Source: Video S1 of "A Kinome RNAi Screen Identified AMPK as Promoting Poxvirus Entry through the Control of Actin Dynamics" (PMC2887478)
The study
The authors use RNAi in Drosophila cells to look for kinases and phosphatases that affect vaccinia infection, then test the kinase AMPK in mammalian cells, including whether it has any role in the actin cytoskeleton when no virus is present.

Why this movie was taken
It is the wild type half of a pair; the partner movie shows mouse embryonic fibroblasts (MEFs) lacking both AMPKα1 and AMPKα2. Here live wild type MEFs are treated with 1 µM PMA, a phorbol ester drug, without virus. Imaging is DIC (transmitted light), one grey panel, with no fluorescent marker. The caption gives one image every 10 s for 30 min; the file holds about 467 distinct frames, more than that would give, so the time per frame is uncertain. It is not stated how long after PMA addition filming began. No clock, label or scale bar is visible in the two frames seen.

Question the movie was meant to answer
How do the edges of wild type cells behave over time in the presence of PMA?

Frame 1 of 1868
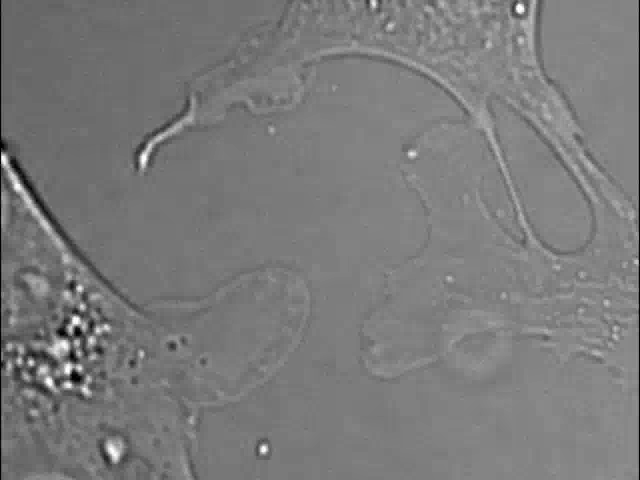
These mouse fibroblasts crawl by pushing out lamellipodia, thin sheets in which Arp2/3-branched actin grows against the membrane, while myosin-loaded actin bundles hold the rest of the margin under tension between adhesions. When a sheet's front lifts and folds back instead of sticking, it becomes a ruffle, which can close into a macropinosome. PMA mimics diacylglycerol and activates protein kinase C; in other cells this promotes Rac-driven ruffling and loosens stress fibres. The experiment asks how the edges respond when AMPK is present, as a baseline for cells lacking it.

The cells already have distinct edge domains. One fibroblast, its body packed with refractile granules (probably lysosomes or lipid droplets), has a smooth, taut side next to a broad, rounded lobe so thin and organelle-poor that it is probably a lamellipodium. The cell above has concave margins, as expected of contractile edges strung between adhesions, and a narrow process that may be a retracting tail, with a small irregular fold near its base. The flat cell facing them has a scalloped margin and a faint rounded contour on its lobe, possibly a dorsal ruffle. Since PMA may already be acting, this is not necessarily an untreated state, and one frame cannot show which edges are advancing.

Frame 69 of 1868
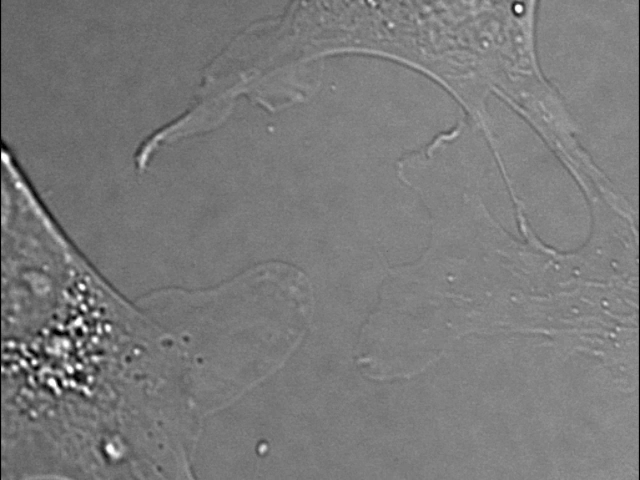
The fibroblasts are remodelling their thin margins while their tensed edges hold still. On the flat cell, a ruffle appears at the corner of its upper lobe, where there was only a bright spot, then runs along the margin toward the neighbour's strand. The lobe barely advances meanwhile, so this looks like a lateral wave: Arp2/3-driven protrusion probably lifts one stretch of poorly attached edge after another.

The largest advance is on the upper cell, where a thin sheet on the outer side of the suspected tail's base spreads into a broad, smooth arch. The granular cell's lobe spreads more modestly, pushing out beside the taut side and along its lower margin. Neither folds obviously, so adhesion there probably keeps pace with actin growth. The suspected tail is also gaining a thin web along its shaft, which makes pure retraction less likely, and the fold at its base reshapes into a small kinked lobe with short folds inside it.

Concave margins and the taut side stay put, so contractile bundles have not yet visibly relaxed. The faint rounded contour vanished early and was probably an out-of-focus object, not a dorsal ruffle. A late focus shift makes changes among the granules unreliable.

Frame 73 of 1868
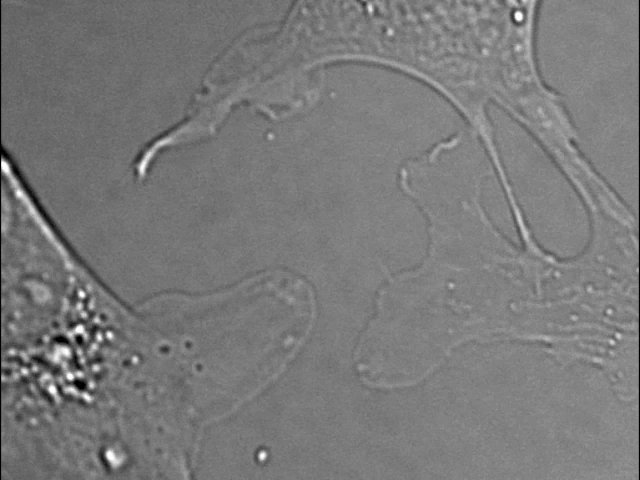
The fibroblasts hold nearly the same shape over this very short interval, probably a single recorded image step, so no new protrusion or retraction can be claimed. All the cells and loose particles shift together and the focus changes, which accounts for most of the apparent movement and makes the granular cell's organelles look rearranged.

Once that shared shift is discounted, the granular cell's lobe keeps its outline and the taut side stays straight, while the other cells' concave margins keep their curvature. Stable adhesions and contractile tension therefore probably still hold these edges. On the flat cell, the fold near the neighbour's strand persists, and another part of the upper margin looks thicker. That would fit a ruffle passing along the edge, but refocusing could produce the same contrast. The web along the suspected tail shows a slightly more angular corner, possibly local membrane remodelling, though one step cannot establish its direction.

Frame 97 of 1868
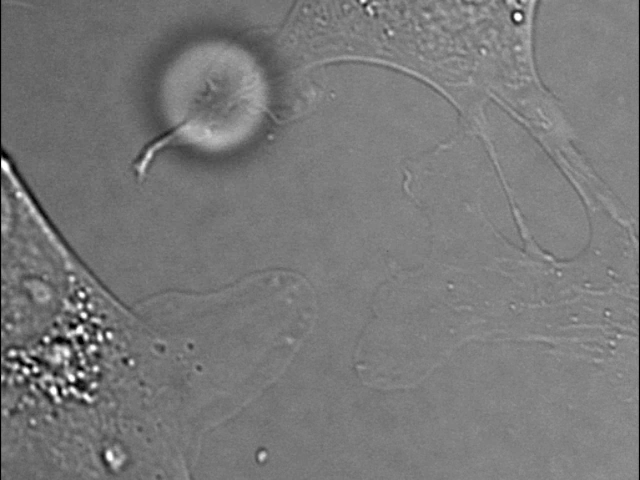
The attached fibroblasts mostly hold their shape over this short stretch, about six recorded steps. The one large change is a round body that enters past the granular cell and drifts over the suspected tail. It is probably a loose, rounded cell floating in the medium: it stays blurred while the attached edges are sharper, and the tail shows through it without bending. It is therefore not a vacuole, bleb or giant macropinosome made by these cells, and it supports reading the earlier vanished contour as something out of focus.

The tail's tip keeps its place, so its adhesion probably still holds, though the web behind it is now partly hidden. The granular cell's lobe and the concave margins barely move, which suggests that adhesion and tension remain balanced. On the flat cell, the fold by the neighbour's strand shrinks step by step to a short remnant, while another fold stays prominent at the lobe's outer corner. Focus wavers, but the ruffle dwindles even in steps where the strand beside it is sharp, so it has probably subsided as branched actin turned over, and the margin now ruffles at the corner instead.

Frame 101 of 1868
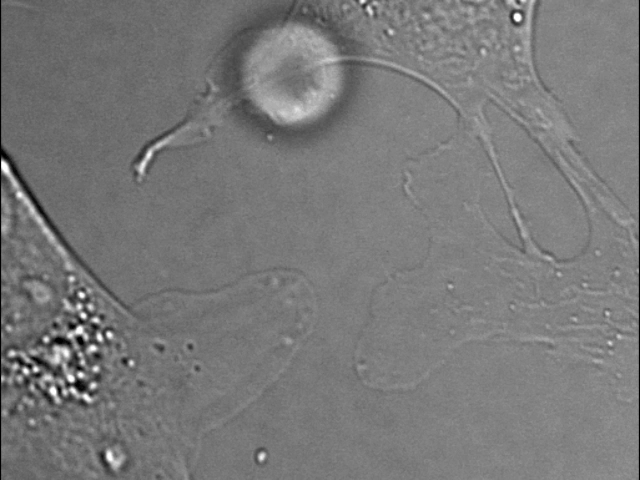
The attached fibroblasts are again essentially unchanged, as expected for about one recorded step; only the rounded body moves appreciably. It has slid along the suspected tail to the start of the upper cell's concave margin, far faster than any attached edge here. That margin shows through it with its curve intact, which further supports a loose cell carried by the medium rather than one pulling on its neighbour.

Its passage uncovers the tail, which still has its bent tip and a thin web widening toward the cell body, with small folds on both sides. The tail therefore keeps a membrane sheet as well as an anchored tip. The folds could be local ruffles, but they were covered a moment ago, so they cannot be called new, and the fold at the base is now hidden.

The flat cell's upper margin regains contrast as focus improves, yet its fold near the neighbour's strand stays a faint remnant. Better focus does not bring the ruffle back, which confirms that it subsided; the corner fold is now the stronger of the two.

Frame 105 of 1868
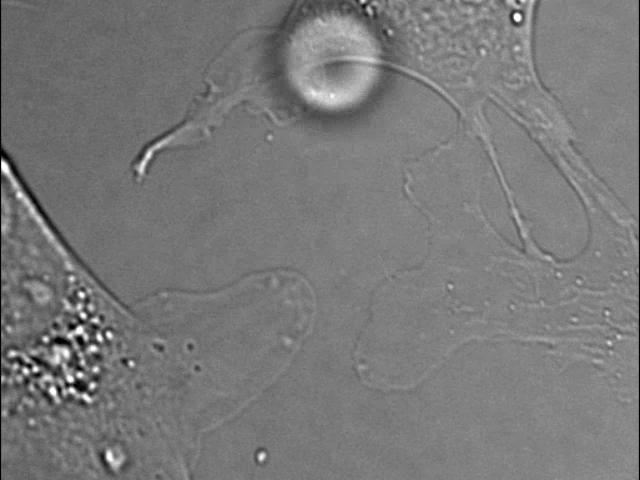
The attached fibroblasts still hold their outlines over what is probably one recorded step. The rounded body moves farther onto the upper cell, with the concave margin showing through it undeflected, so it still behaves like a loose cell drifting above the layer.

Its passage uncovers the base of the suspected tail, where the sheet that spread earlier is still extended: a faint arched edge on the outer side and a wavy, folded edge facing the gap. The process is therefore more than a bare retraction fibre. It probably combines a stiff, anchored tip with a lamella kept thin by branched actin, and the wavy edge would fit a ruffle where membrane has lifted rather than stuck. The sheet outlasted the body's passage without drawing in, which fits an attached lamella rather than a passing fold.

The granular cell's lobe and taut side are unchanged. The flat cell keeps its corner fold and only a remnant of the one by the neighbour's strand, with no measurable advance.

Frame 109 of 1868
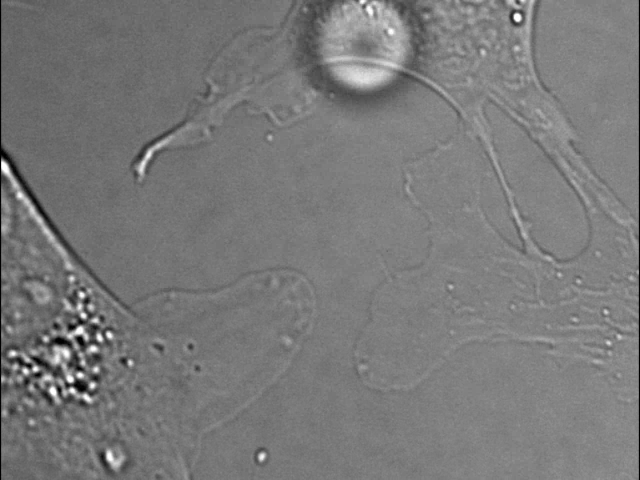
The attached fibroblasts again hold their edges over what is probably one recorded step, while the rounded body drifts farther over the upper cell. The concave margin beneath it keeps its curve, so there is still no sign that the body pulls on the cell.

Its passage exposes more of the suspected tail's base. The wavy edge is one side of the small, angular lobe seen before the body arrived; its margin turns back toward the cell body and encloses several tiny rounded spots. Short folds filled this lobe earlier, so the spots are probably what is left of them, though vesicles or young macropinosomes cannot be excluded in DIC, and none was seen forming. On the outer side, the arched thin sheet can now be followed to the cell body, so this region is a broad lamella tapering to an anchored tip, not a bare retracting tail.

The flat cell's corner fold and the granular cell's lobe stay in place, with no measurable protrusion or retraction.

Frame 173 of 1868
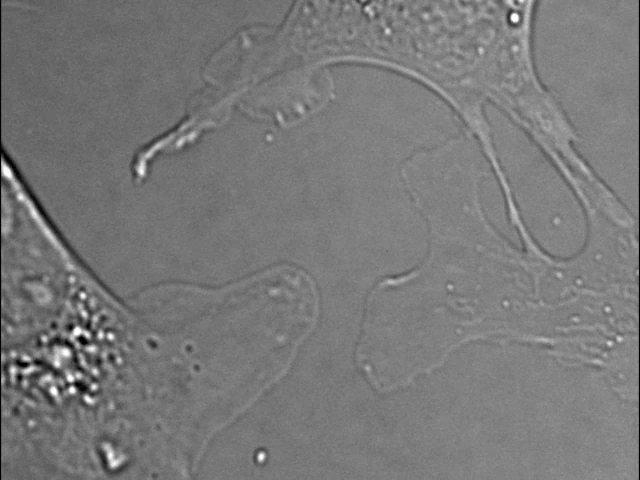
The fibroblasts keep switching which stretch of edge ruffles while their tensed borders hold. On the flat cell, the corner fold shrinks to a spot that slides down the upper lobe's front and vanishes, and neither it nor the fold by the neighbour's strand returns once focus recovers. A new fold then thickens in the notch between its two lobes, with little advance. Probably actin polymerisation falls at one site and lifts poorly adherent membrane at another. The lower lobe's rounded tip also becomes angular, as if pulled between fewer attachment points.

The granular cell's lobe creeps outward slightly and gains an inner contour parallel to its margin, possibly a low ruffle or the boundary between lamellipodium and lamella. On the upper cell, the arched outer sheet widens a little more and raises a fold of its own. The spots in the small lobe opposite now form short bars along its edge, which favours radial folds over vesicles. New thickenings along the tail suggest folding there too, yet its tip stays anchored and the concave margin keeps its curve, so contractile tension probably persists.

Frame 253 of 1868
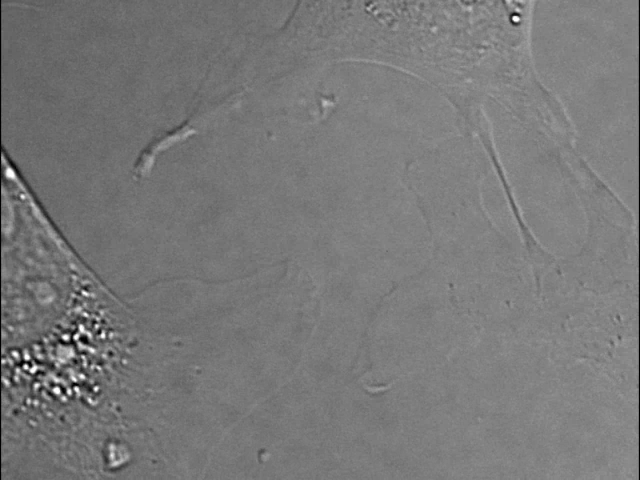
The fibroblasts keep relocating their ruffles without net advance. On the flat cell, the notch fold shortens into a compact spot that lingers near the shoulder of the lower lobe, dwindling over most of this interval. Before it is gone, the lower lobe's angular tip rounds out and raises a new curved fold. Probably actin growth rounded this stretch, then lifted it where adhesion lagged. The two folds coexist and no continuous wave links them, so they may be separate bursts.

On the upper cell's small lobe, the short radial bars smooth away, then the margin gathers into a compact fold at the corner nearest the concave edge. It could be closing toward a macropinosome, but no vesicle is seen forming. The arched sheet opposite becomes scalloped, which fits local retraction between remaining attachments.

An abrupt late focus change explains the fading of the thin lamellae and granules, so neither has dissolved. The new folds and the tail's end stay distinct, which would fit structures standing above the substrate. The granular cell's lobe, taut side and concave margin hold position, so PMA has still not visibly released their tension.

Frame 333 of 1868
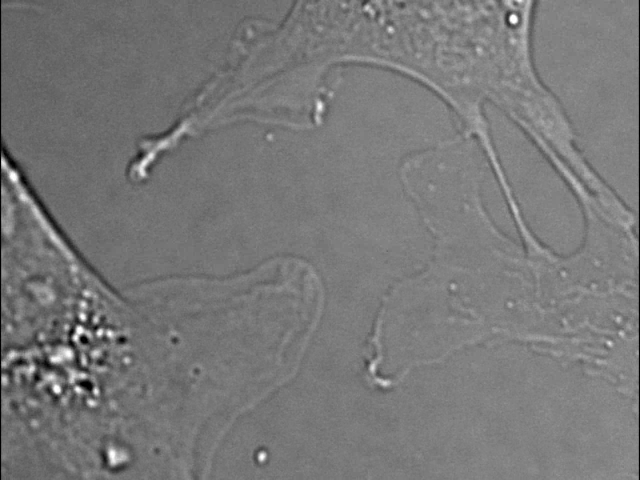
The flat cell is now folding back the edge it recently rounded out. The ruffle on its lower lobe first lengthens from the tip along the side facing the granular cell, then kinks into short knots as that side draws back slightly. Actin assembly probably lifted this weakly attached stretch, and rearward flow then crumpled it; small macropinosomes could form here, but none is resolved.

The granular cell's lobe instead creeps forward at its upper corner, which broadens from a point into a curve with a second contour behind its edge. Adhesion probably still lets this sheet spread, with a low ruffle or lamella boundary inside it.

On the upper cell, the small lobe's corner fold separates into bars, then compacts again. The suspected tail becomes knobbly and raises a small side fold, yet its tip stays anchored. Refocusing brings back the thin lamellae, confirming they had not dissolved, while the concave margins and taut side still hold, so tension persists beside active ruffling.

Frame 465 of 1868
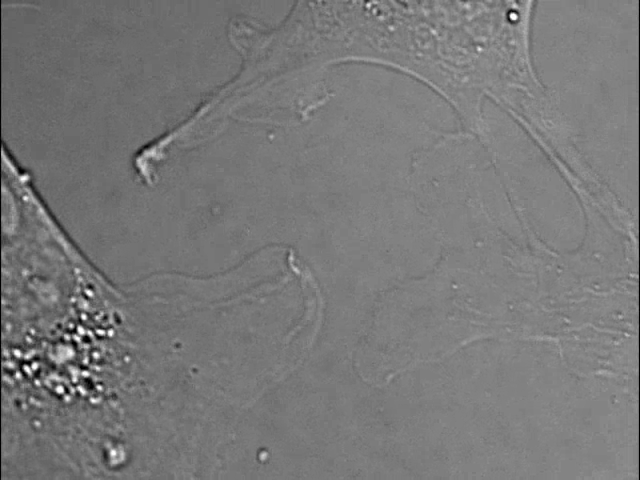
The granular cell's lobe now ruffles openly instead of only spreading. A bright fold starts at its upper corner, lengthens, runs down the leading edge, then shortens back toward the corner. The upper margin creeps forward while the front barely advances, so actin assembly has probably outpaced adhesion there and lifted the sheet in a travelling wave.

The flat cell does the reverse: its tip fold shrinks to a small knot and flattens, leaving a thin rounded edge slightly farther out, so renewed protrusion probably smoothed it. A separate ridge flares briefly along its lower margin. Fading of this cell and the strand to its neighbour is probably mostly defocus.

On the upper cell, most of the scalloped outer sheet draws in and folds down against the tail's shaft, leaving only a rounded, looped lobe beside the cell body. A sheet that once spread as a smooth arch has thus largely retracted, probably as its attachments failed. The opposite corner fold loosens and breaks up, and a thin web appears along the shaft on that side. The tail loses its side fold, but the tip stays anchored. A bead bulges on the taut side without bending it, and the main concave margin holds, so tension still persists.

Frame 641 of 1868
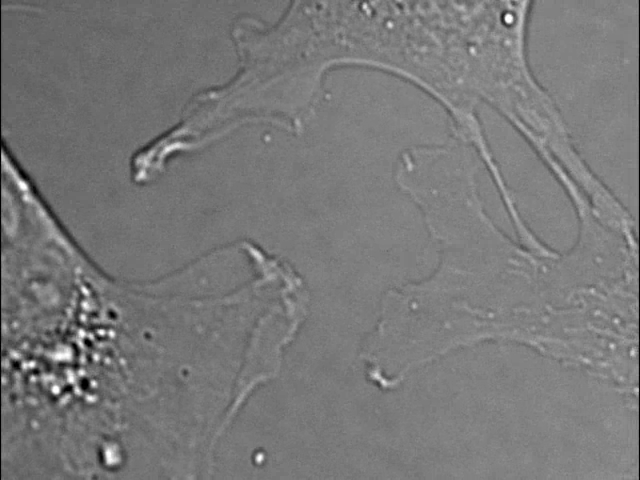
The granular cell's lobe now tips from ruffling into retraction. A second wave lights its lower leading edge, fades, then returns as one continuous fold along most of the front. That fold breaks into knots near the upper corner while the front draws back. The corner also retreats toward the cell body, and the upper margin changes from wavy to concave. Probably the lifted sheet lost attachment, and rearward actin flow with myosin tension hauled it in, so adhesion no longer keeps pace here as I suggested earlier.

On the flat cell, a fold rises along the lower lobe's front, splits, and collapses into a compact knot at the tip, which may trap fluid, though no macropinosome is resolved. Its upper lobe edges outward and raises a small corner fold.

The upper cell's small lobe smooths into a broad web with a thickened rim, and a small bulge appears on the tail's outer side late on. The tip turns blunt and folded but stays anchored. The main concave margin holds. The granular cell's taut side stays smooth and unbroken but has been creeping steadily outward since early in the film, so it is a tensed edge that the spreading cell body slowly carries forward, not a fixed one.

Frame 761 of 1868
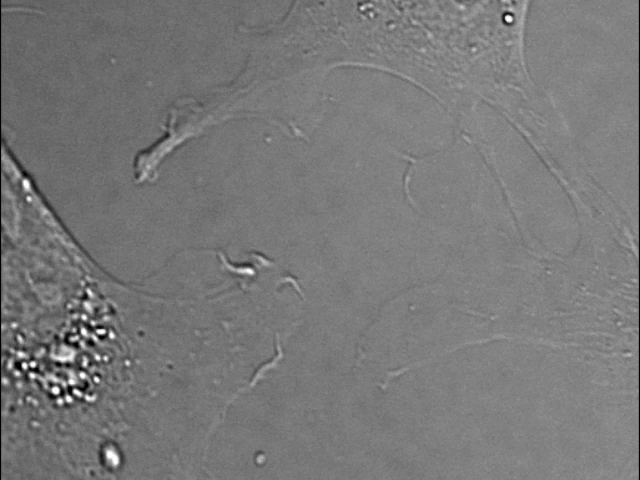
The granular cell's lobe has not collapsed after the retraction I described: it draws in at one point while re-extending beside it. Its upper margin swells from a slope into a convex arch, while the corner fold thickens, slides toward the cell body and splits into separate pieces. Actin assembly probably restarts along the arch while rearward flow carries the lifted membrane inward. Beside the corner, a knot of the collapsed ruffle curls within a few recorded steps into a small ring, which then shows as a round, dark-centred spot just behind the edge. This is the best candidate so far for a macropinosome: most ruffles sink back, but some close into vesicles (PMC4689489). DIC cannot show that it sealed. The lower front's continuous fold shortens into a kinked ridge, with little further retreat.

The flat cell's tip knot loosens and flattens, leaving no resolved vesicle, while its upper corner fold lengthens along the front. On the tail, the small outer bulge grows into a looped, branching ruffle, and the looped lobe nearer the cell body flattens.

The abrupt midway fading of thin sheets is a focus shift, not disassembly; the sharper folds probably stand higher. The anchored tip, taut side, concave margin and connecting strand all persist, so ruffling still coexists with local tension.

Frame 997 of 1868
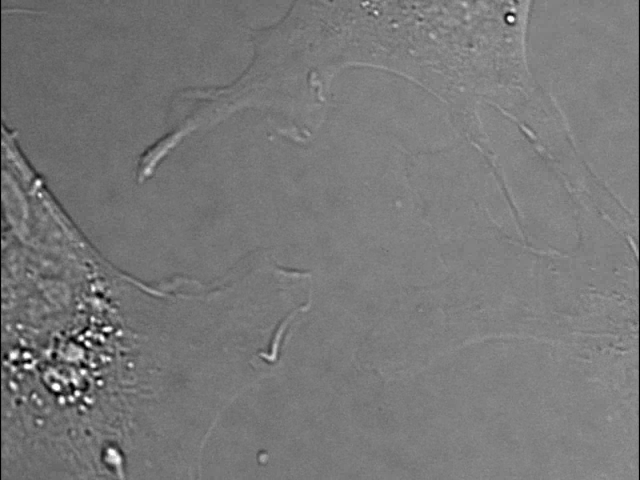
The granular cell abandons the arch it had just rebuilt. The arch holds its bulge at first, then sinks as its fold slides inward and crumples onto the contour behind it, which becomes the free edge and continues the taut side; a faint sheet then re-emerges beyond it. That contour was therefore probably a contractile actin bundle or lamella boundary, where retraction stopped. The outer corner re-extends slightly, and after the front's kinked ridge breaks up, a new fold rises below the corner. The ring-shaped spot behind the corner moves slightly inward over the first part of this interval, then disappears with a focus shift. It lasted longer than a passing fold would, which favours a vesicle, but its fate is unknown.

The flat cell repeats its cycle: its lower tip rounds out, throws up a strong kinked ruffle, then flattens, though defocus exaggerates its final fading. On the upper cell, the web's rim gathers into a compact fold that moves to the concave margin, loosens, and is followed by a fresh sheet. This resembles rearward flow followed by renewed protrusion. The tail loses its branching ruffle and slims, then regains a thin outer sheet while its tip stays anchored. The main concave margin holds, and the taut side continues its slow outward creep without losing its smooth line.

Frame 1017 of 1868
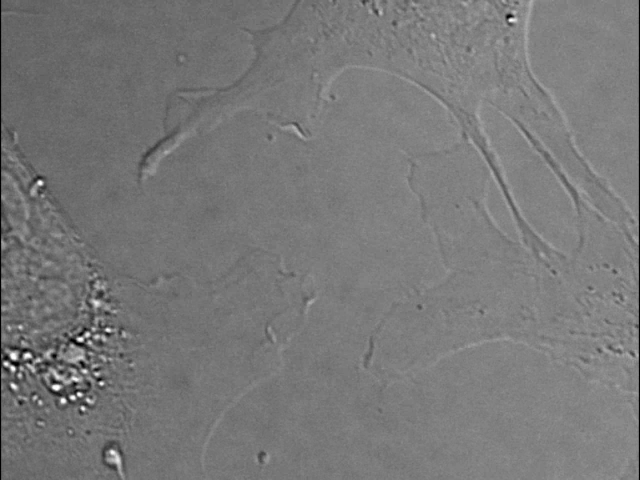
The granular cell's front is dismantling its latest ruffle. Over about five recorded steps, the long fold below the corner first breaks between its upper end and its lower knot, then shrinks to short bars, and the corner fold shortens too. The break comes while nearby edges are still in similar focus, so the fold has probably really subsided, as branched actin turns over and membrane settles or is drawn back. The outer margin barely moves, which argues against a new bout of retraction.

On the upper cell, the fold at the concave margin dwindles to a small remnant, while its partner nearer the tail tightens into a compact fold. The flat cell shows a short fold on its lower lobe, possibly a new ruffle, though focus is returning to its thin margin.

That focal shift toward the substrate also fades the taut side and the contour continuing it, so neither shows loss of tension. The contour must sit higher than the thin sheet, so a raised fold is as plausible as the contractile bundle I proposed. The concave margins and strands reappear in place, still apparently under tension.

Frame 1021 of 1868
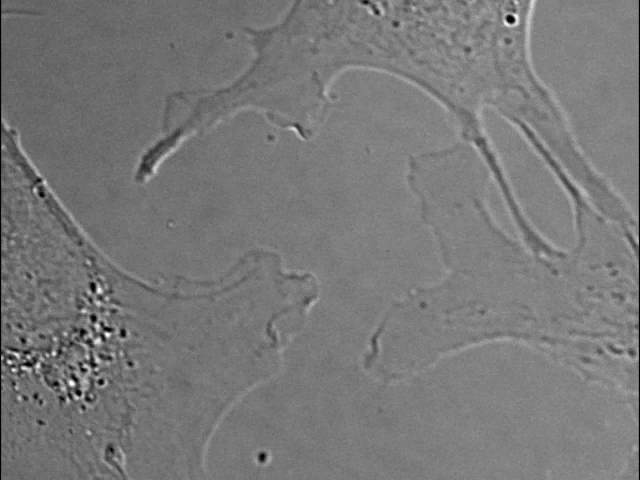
The fibroblasts hold their outlines over what is probably one recorded step, and refocusing accounts for most of the difference. The granular cell's taut side returns straight and in place, running without a break into the inner contour, with the thin sheet still beyond it. That smooth continuity tips the balance back toward a tensed actin bundle or lamella boundary rather than a loose raised fold, although DIC cannot show myosin or actin directly.

At the same cell's front, a thin, kinked line again links the corner to the lower knot. The ruffle I described as breaking into bars had therefore probably only partly subsided, its lower stretches having been lost to defocus.

The flat cell's short fold stays visible in both focal planes, making it more likely a genuine ruffle, though its start remains undated. The upper cell keeps its compact fold near the tail, and a thin remnant by the concave margin regains contrast. The tail's tip stays anchored, so local ruffling and tension still coexist in PMA.

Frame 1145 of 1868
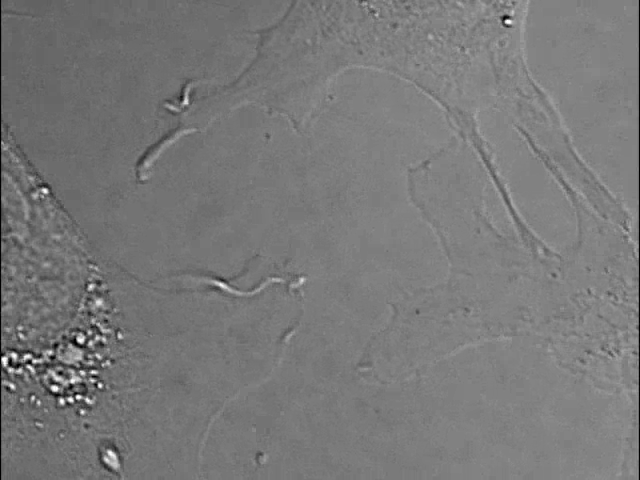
The granular cell is lifting its regrown upper sheet into a large ruffle. The corner first gathers into a compact knot; then the sheet's margin folds progressively into a long, wavy ridge that settles near the inner contour as the knot shrinks. Actin growth probably outpaced adhesion again, with rearward flow drawing the lifted membrane inward. The front's kinked line fades with little retreat, and a short new fold appears below the corner.

The thin sheet beside the upper cell's tail rounds into a loop, curls back and crumples into a compact, forked fold. Across the tail, the other fold lengthens and then flattens into a pointed margin, so these ruffles are out of step. No macropinosome is resolved. The flat cell smooths its lower tip and raises a small fold at its upper corner.

The taut side fades with focus but returns in place midway; with the anchored tail tip and main concave margin, it shows that ruffling has not abolished local tension.

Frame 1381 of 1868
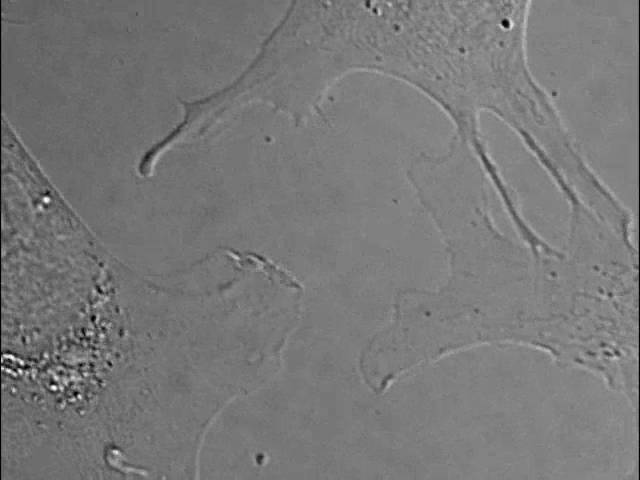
The granular cell folds its upper sheet away and then rebuilds it. The long ridge shortens to a kink and breaks into bars. A peaked sheet then extends beside the outer corner, carrying its own fold, and broadens into a thin arch beyond the inner contour. This repeats the earlier rebuilding, so actin assembly probably restarts there after rearward flow clears the lifted membrane. Below the corner, the front's fold kinks, comes away from the margin and curls into a small ring with a dark centre, while the edge beside it recovers and folds again. The ring fades in place, so it could be a macropinosome or a pocket that reopened.

Beside the upper cell's tail, the forked fold lengthens, draws against the shaft and subsides. It leaves a concave margin ending in a small spike, which suggests this ruffling sheet has become a tensed edge held at an attachment point.

The flat cell raises a fold at its lower tip, which lengthens and then thins, leaving an angular corner slightly farther out. Refocusing, rather than organelle loss, probably dims the granules. The concave margins and tail tip still hold, and the taut side remains smooth as it creeps outward.

